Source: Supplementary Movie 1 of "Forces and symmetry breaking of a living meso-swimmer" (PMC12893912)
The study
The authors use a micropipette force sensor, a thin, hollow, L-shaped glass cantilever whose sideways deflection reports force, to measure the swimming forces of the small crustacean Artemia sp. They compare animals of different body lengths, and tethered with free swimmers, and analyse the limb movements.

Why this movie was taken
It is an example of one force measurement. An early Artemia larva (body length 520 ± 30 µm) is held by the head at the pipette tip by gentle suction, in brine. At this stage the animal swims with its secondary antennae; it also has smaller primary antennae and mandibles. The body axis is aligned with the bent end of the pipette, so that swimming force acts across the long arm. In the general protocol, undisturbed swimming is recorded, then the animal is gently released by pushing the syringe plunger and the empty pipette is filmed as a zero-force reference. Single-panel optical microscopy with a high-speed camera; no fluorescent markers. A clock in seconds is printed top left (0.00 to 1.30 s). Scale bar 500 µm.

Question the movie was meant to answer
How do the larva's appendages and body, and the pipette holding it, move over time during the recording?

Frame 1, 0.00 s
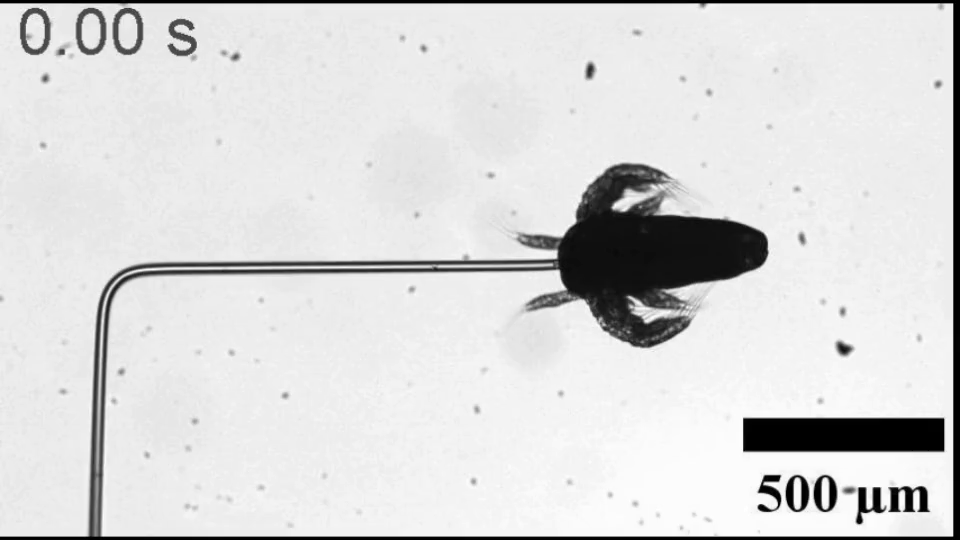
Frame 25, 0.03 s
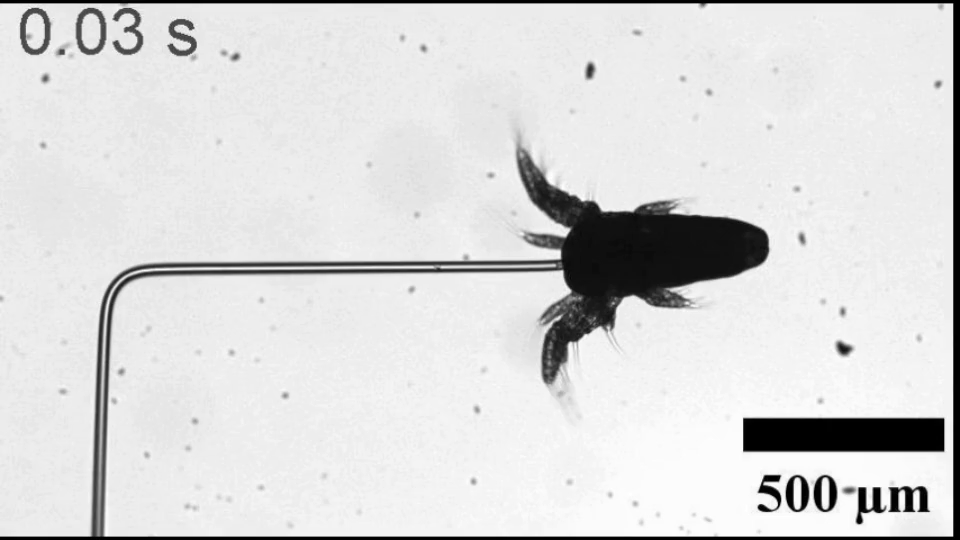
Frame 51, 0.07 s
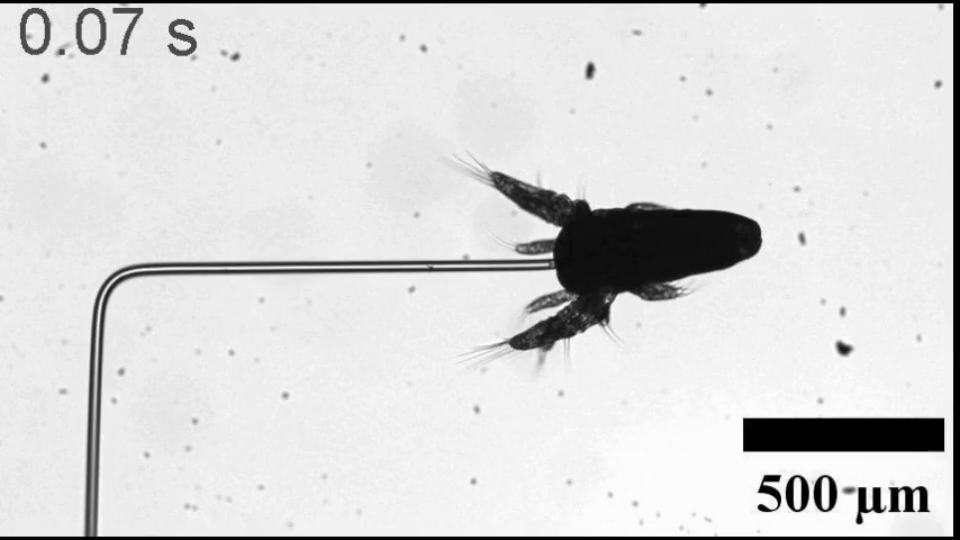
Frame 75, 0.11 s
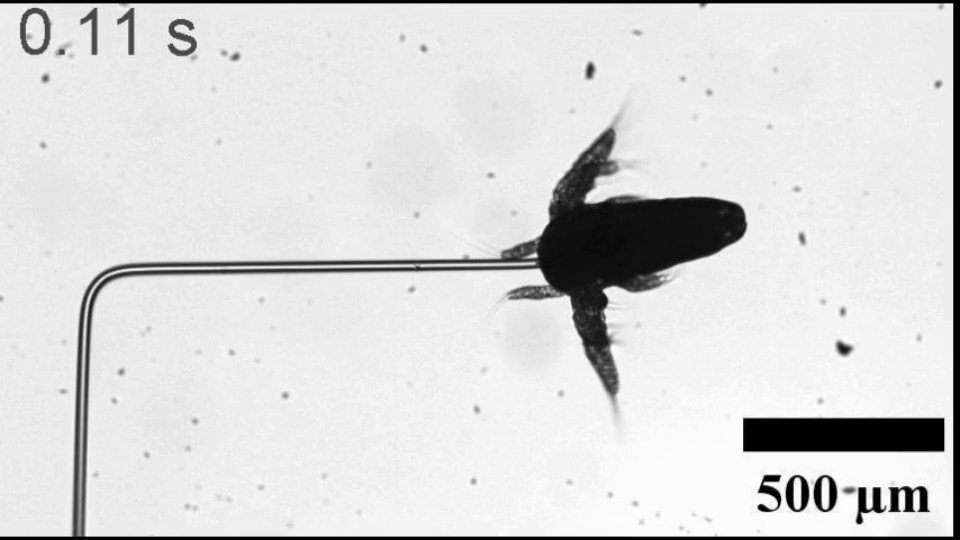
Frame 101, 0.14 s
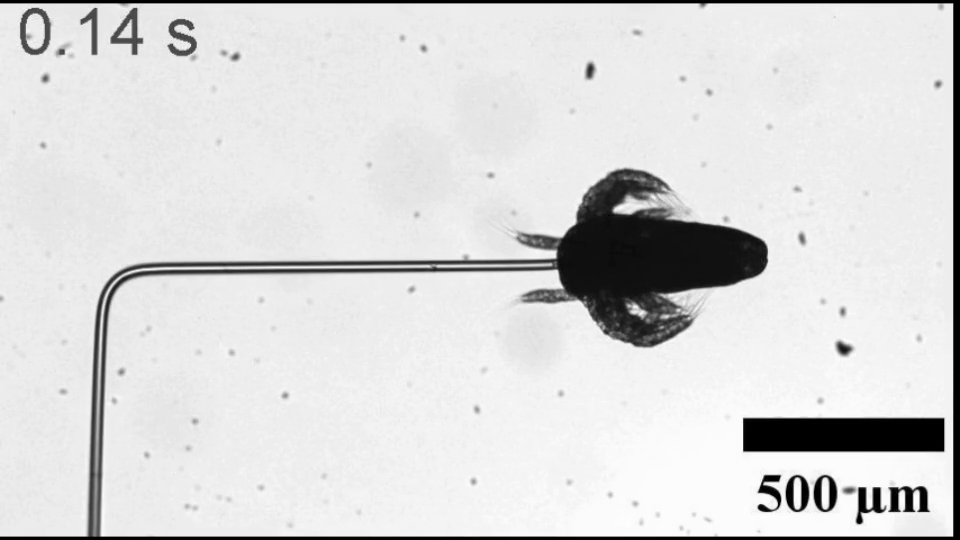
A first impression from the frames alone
The two antennae swap order in recovery over the first three beats, and the asymmetry then partly relaxes. Seen: in the first recovery (frame 27) the antenna that leads the power stroke is also the more forward and extended, while its partner is bent at about a right angle. By frame 131 the partner is straight, and by 235, 339 and 443 it is ahead and straight while the power-stroke leader is still curled. The partner also folds less: it is fully curled at frame 105, more open at 209, 313 and 417, and curled again at 521 and 625. The notes say only that one antenna consistently leads. The frames show that it leads the power stroke but trails in recovery once the pattern is established, and that left-right phase changes over several beats. Inference: the larva may be modulating one limb's stroke, as in a turning attempt, on top of any fixed bias. A fixed injury would not readily explain a change within about 0.3 s. Only about seven beats are available, so waxing and waning is provisional.

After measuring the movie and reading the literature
One antenna's forward time varies between beats
In one brine-shrimp larva held by the head, one of the two swimming antennae spent more or less time swung forward from beat to beat over six beats, and the body's sideways swing varied with it; the cause is untested.

A brine-shrimp larva rows with two large antennae. The first reader reported that the antenna leading the power stroke led the first recovery but trailed later, that its partner folded less, and that left-right phase changes, perhaps in a turning attempt.

Two limits come first. No test here can show cause or purpose: there is one larva, six usable beats, one view and no timed cue. And my own first simplification, a fixed timing offset, failed one of two checks.

I tracked both antennae in the body frame. The compared stills are 104 frames apart while beats last 98-108 frames, so they are not quite matched. Timed by each limb's own mid-sweep crossing, the lower antenna trails in recovery by 4.7, 15.5, 0.7, -3.3, 2.5 and 6.1 ms. It is ahead at mid-sweep in 1 of 6 beats, by about one sampling interval, and early in recovery in 3 of 6. In the power stroke it trails in 6 of 6, by 2.8-15.4 ms. Its reduced folding in the middle beats is confirmed after phase alignment. The order swap is therefore real but small, and it follows an unusually late, short sweep in beat 2, not a smooth three-beat trend.

What varies best is how long the lower antenna stays forward: 0.48 of the cycle rising to 0.63, then 0.56. Recovery lag and the following power lag mirror each other (r = -0.97; still negative without beat 2), so the forward excursion stays centred 6-9 ms behind its partner. But when the cycle is cut from one forward position to the next, the best time shift runs from 0.7 to 12.1 ms, so phase is not simply constant.

Body yaw in the power stroke covaries with the lower limb's lag (r = 0.94, n = 6; 0.87 without beat 2). Which causes which is unknown. Yaw correction does not remove the effect. Silhouette size is steady, but the lower limb's projected reach drops in beat 3, so out-of-plane motion remains possible.

It repeats in 0 of 2 other movies: a second tethered larva holds a 1-2 ms shift in 6 of 6 cycles, and a free one in 3 beats.

The source paper overlays unordered left and right traces of free swimmers with visible spread and, in what I read, does not discuss it. Copepod nauplii are known to reorient by slightly asymmetric strokes (PMC3480368). This is a modest further instance of a known kind; active variation of one limb's stroke is the likeliest account, by inference.

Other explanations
1. Sampling phase as full explanation (about 0.08): distorts the frame-104 comparison, but the change survives event timing.
2. Roll or tilt altering the projection (about 0.17). Against: mean silhouette length 206.5-207.7 px and maximum width 84.8-86.0 px are steady. For: L's maximum projected reach in the power stroke drops to 106 px in beat 3 (120, 121, 106, 119, 115, 120; U 114-116), so L may leave the plane there. A round opaque trunk is a weak roll test; one view cannot exclude this.
3. Body-axis or yaw error (about 0.03): removing or adding yaw leaves recovery lags of +14.4/-2.5 to +16.7/-4.0 ms for beats 2/4.
4. Passive response to yaw, flow or the suction hold (about 0.12): direction of cause is open. Movie 4, also tethered, shows much less, but is a single other animal.
5. Fixed injury or bias: may explain why L always starts the power stroke later, not the changing dwell.
6. Release pressure: beat 7 onward only.

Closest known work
Nearest: PMC3480368 (copepod nauplii; passages opened): Acartia tonsa reorients in jumps by 'slightly asymmetric strokes', other species by opposed strokes of the two sides. Same: nauplii beat the two sides unequally, there with turning. Different: free copepod jumps. Left as new: only the beat-by-beat description of changing forward dwell in one tethered Artemia larva.
PMC12893912 (source; opened): same animal and method; unordered left/right overlays already show such spread.
PMC7671147 (barnacle nauplii; passages opened): limb kinematics and flow; no left-right timing in the passages read.
Williams 1994 (Artemia rowing) seen only as a citation there; not opened.
Six searches showed no Artemia left-right stroke study; the search covers only open titles and abstracts.

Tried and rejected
My first reading, a locked left-right lag with only the sweep window moving, was dropped: it holds for recovery-then-power cycles but not for power-then-recovery cycles (12.1, 0.7, 4.3, 7.5, 8.2 ms), and mean lag itself correlates with yaw swing (r = -0.82, p = 0.046). 'Antennae shift in opposite directions' also dropped: the upper limb's mean moves clearly only once (8.5 to -2.3 deg) and its sweep limits hardly change (forward 70-77, back -76 to -81). First tracking script gave no output. Fixed-frame and pipette-minimum alignment mix phases. Recovery yaw swing does not follow recovery lag (r = -0.34, n = 5). Beat 7 excluded.

